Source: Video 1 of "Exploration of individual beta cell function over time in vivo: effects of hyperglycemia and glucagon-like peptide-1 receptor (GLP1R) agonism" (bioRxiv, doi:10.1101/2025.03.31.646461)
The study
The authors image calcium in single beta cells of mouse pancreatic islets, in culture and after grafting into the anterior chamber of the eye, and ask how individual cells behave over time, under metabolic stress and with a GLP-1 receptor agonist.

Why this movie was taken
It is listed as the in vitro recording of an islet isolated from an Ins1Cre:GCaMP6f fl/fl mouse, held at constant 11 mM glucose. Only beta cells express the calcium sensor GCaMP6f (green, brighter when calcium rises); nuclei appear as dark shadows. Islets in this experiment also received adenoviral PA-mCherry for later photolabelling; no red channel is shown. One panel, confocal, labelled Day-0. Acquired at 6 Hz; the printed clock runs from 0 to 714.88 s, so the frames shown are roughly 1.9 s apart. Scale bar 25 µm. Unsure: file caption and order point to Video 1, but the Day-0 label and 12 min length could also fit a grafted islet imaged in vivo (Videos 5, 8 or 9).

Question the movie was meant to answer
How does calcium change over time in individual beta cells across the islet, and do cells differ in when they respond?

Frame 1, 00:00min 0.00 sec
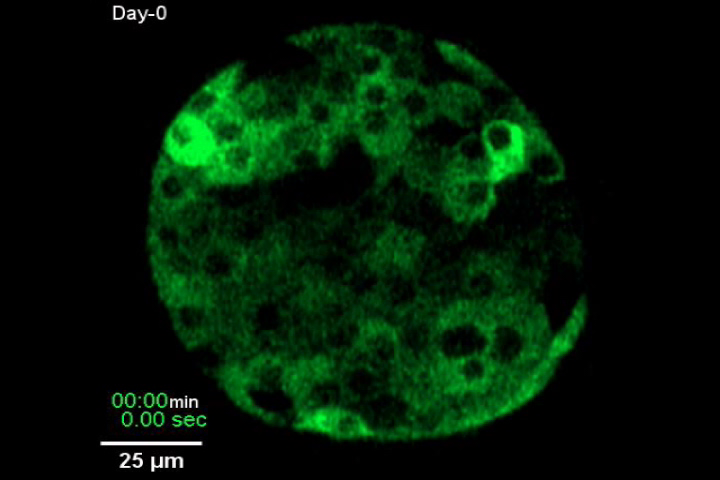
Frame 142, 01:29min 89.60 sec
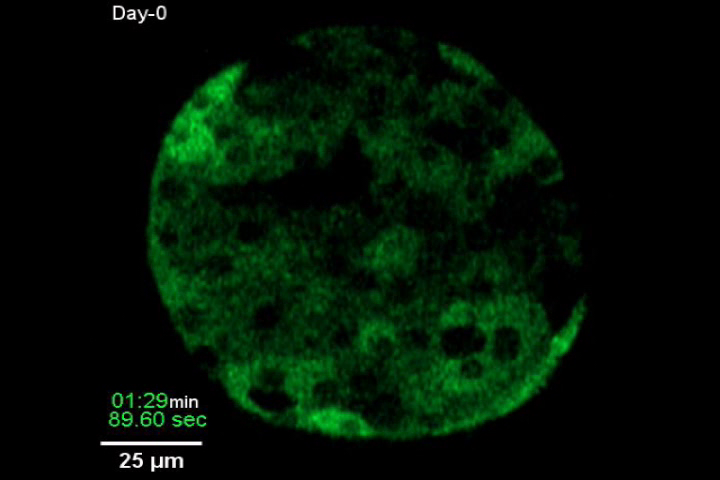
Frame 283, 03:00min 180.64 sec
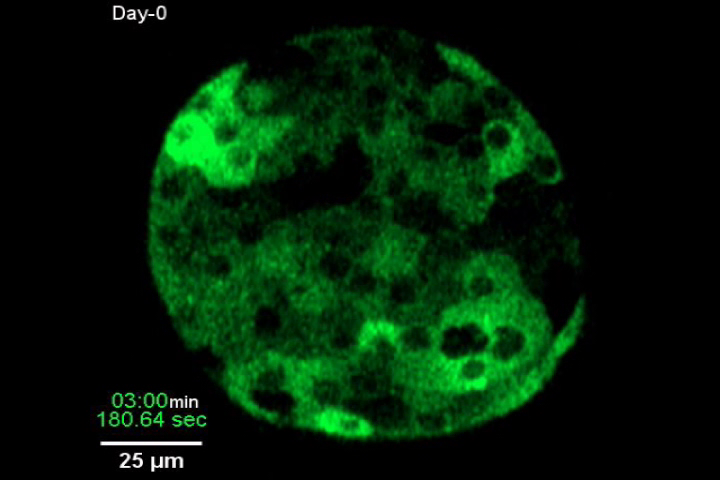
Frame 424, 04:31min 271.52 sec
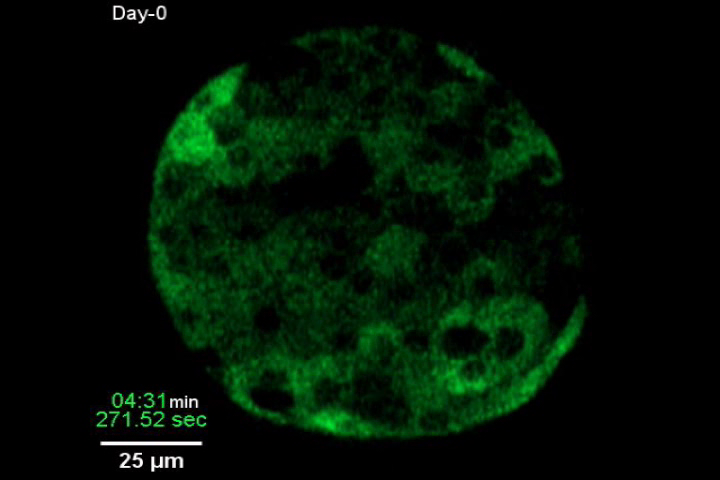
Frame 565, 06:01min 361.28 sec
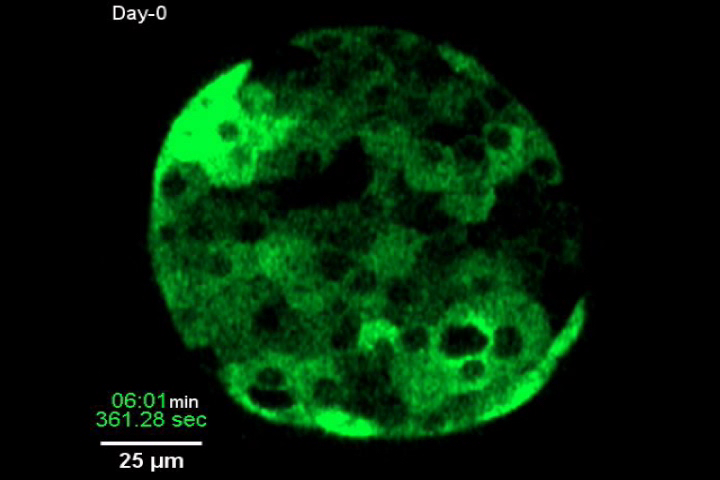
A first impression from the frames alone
One islet plane behaves as two partly independent firing territories. Seen: in the notes' measurements the large-hole tissue and its rim rise almost as one (correlation 0.96), but agree with the flank only at about 0.5 in every part of the movie. Each side fires with the other near rest (large-hole side near 210, 346, 506, 587 and 596 s; flank near 41 and 526 s). Known: connexin-36 coupling usually recruits much of an islet. Inference: coupling across the middle may sit close to propagation failure, so each territory has its own burst generator and synchrony is conditional. Unique images are about 1.3 s apart, so some solo pulses could be waves caught partway.

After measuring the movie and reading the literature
One fast calcium wave can mimic two territories
Two ends of a mouse islet seem to fire separately in this movie most likely because a calcium wave that crosses the islet in a fraction of a second is shown only once every 1.28 seconds, so it is sometimes caught when only one end is bright.

Beta cells in an islet are joined by gap junctions, and a calcium pulse usually passes through them as a wave. The first reader saw the tissue around the large holes (lower right) and the upper-left flank bright at different moments, and proposed two partly independent territories.

First, the limit: the test that would settle this, following each one-sided pulse at 6 Hz, cannot be run. None of the 34 strictly one-sided frames was traced to the other end.

What is seen. Hole tissue and its rim rise together (r 0.91-0.95); hole and flank agree at 0.52, on both sides of a focal-plane jump at about 445 s. Both ends are up in 71 frames, the hole alone in 26, the flank alone in 8. Four of the five named hole-side frames hold; neither named flank frame does, because the flank core is at rest and top cells are lit.

No border is seen. Neighbouring strips between the ends correlate at 0.92-0.99 and agreement fades smoothly. Of 198 event frames 149 are intermediate, and sorted they look like an advancing front. Partial waves of varying reach could look the same, so this alone excludes only a fixed line.

The movie is too coarse. An image comes every 1.28 s and pulses usually fit within one. A simulated wave with a 0.15 s delay and no failures reproduces the correlation and one-sided counts; independent ends do not. Counts not used in that fit separate the rivals better. If waves often failed, the hole would also be caught alone while fading. There are 4 such dim frames: the wave model expects 4-17, failure models from 8 to 35, across settings. Bright hole-only frames outnumber bright flank-only ones 10 to 1, as for a wave led from the hole side.

Video 2, the same islet, is scanned slowly enough that rows act as a clock. In 11 of 29 frames a pulse edge could be measured; all fitted tilts are at most 0.2 s across the islet, 7 right-first and 4 left-first. The edges are noisy and time left against right, not hole against flank. The paper's SFig 1B shows this very islet lighting from lower-right rim to upper-left flank, and SFig 1D puts mean response times within about 0.9 s. In Video 3, listed as its 24 h re-imaging, r is 0.79 end to end.

Measured against this: lag and stroboscopic tests show no order; slow swings in which end dominates slightly exceed the model (p about 0.01).

Inference, about 80%: most one-sided frames are one fast wave caught partway, with the origin sometimes changing. Coupling was not tested. Local and global waves are already described in mouse islets (PMC5743929).

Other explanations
Two fully independent generators (<2%): predicts r 0.004 and both-up 0.032; observed 0.521 and 0.127.
Partly independent territories with a fixed weak line (about 5%): no step in the spatial correlation; too few dim hole-only frames for frequent solo pulses (4 vs 15-33). A zero-lag solo-failure model was not excluded by the first fit alone (misfit 10.4 vs 1.9 over 11 statistics, coarse grid).
Partial waves of variable reach (about 12% as main cause): these too would give a smooth correlation fall-off and graded averages, so checks do not exclude them. Against: the models with failure rates from 5% per end all overshoot dim hole-only frames. Occasional local pulses remain possible, as at 41 and 526 s.
Changing wave origin (compatible with the main explanation): 10% reversed waves fit equally well, 4 of 11 Video 2 edges are left-first; 30% reversed also falls within the ranges of a check.
Focus jump, drift or bleaching as the whole cause (<3%): r similar on both sides of the jump, drift at most about 2 px, mean brightness flat. The hole/flank amplitude ratio does vary, 0.76-1.67, and may feed the slow swings.

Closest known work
Nearest: the source preprint (PMC11996457, read under its DOI): same islet, rim-led wave in SFig 1B; one-sided frames not discussed.
PMC5743929 (opened at passages): 10 Hz imaging of mouse islet slices at 8 mM glucose; waves range from local to global, more large ones in the plateau. Same: partial waves and near-critical coupling are already described. Differs: slices, full time resolution, no fixed two-part division in the passages read.
PMC11115366 (opened at passages): technical considerations for islet connectivity, recordings at 1-10 Hz; the passages read do not state this sampling error.
PMC11820133, PMC11952499: search abstracts only, not opened.
Left as new: nothing biological; only a caution that this displayed movie is too coarse for its pulses.

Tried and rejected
Lagged firing between decoded frames: cross-correlation at +/-1 frame -0.25 and -0.26, symmetric, so no sign of a lag of a frame or more. Event-conditioned neighbours: no clear order. Stroboscopic drift: null. Fixed border: none. Main file with even frames: refused. Timing flank directly against hole in Video 2: not possible, their rows are scanned roughly a second apart. The imbalance-persistence test was one of several looks, so p about 0.01 is weak. Earlier statement that 5-10% failure cannot be excluded is now narrowed: the failure models run in a check overshoot dim hole-only frames, but only a few parameter sets were tried.

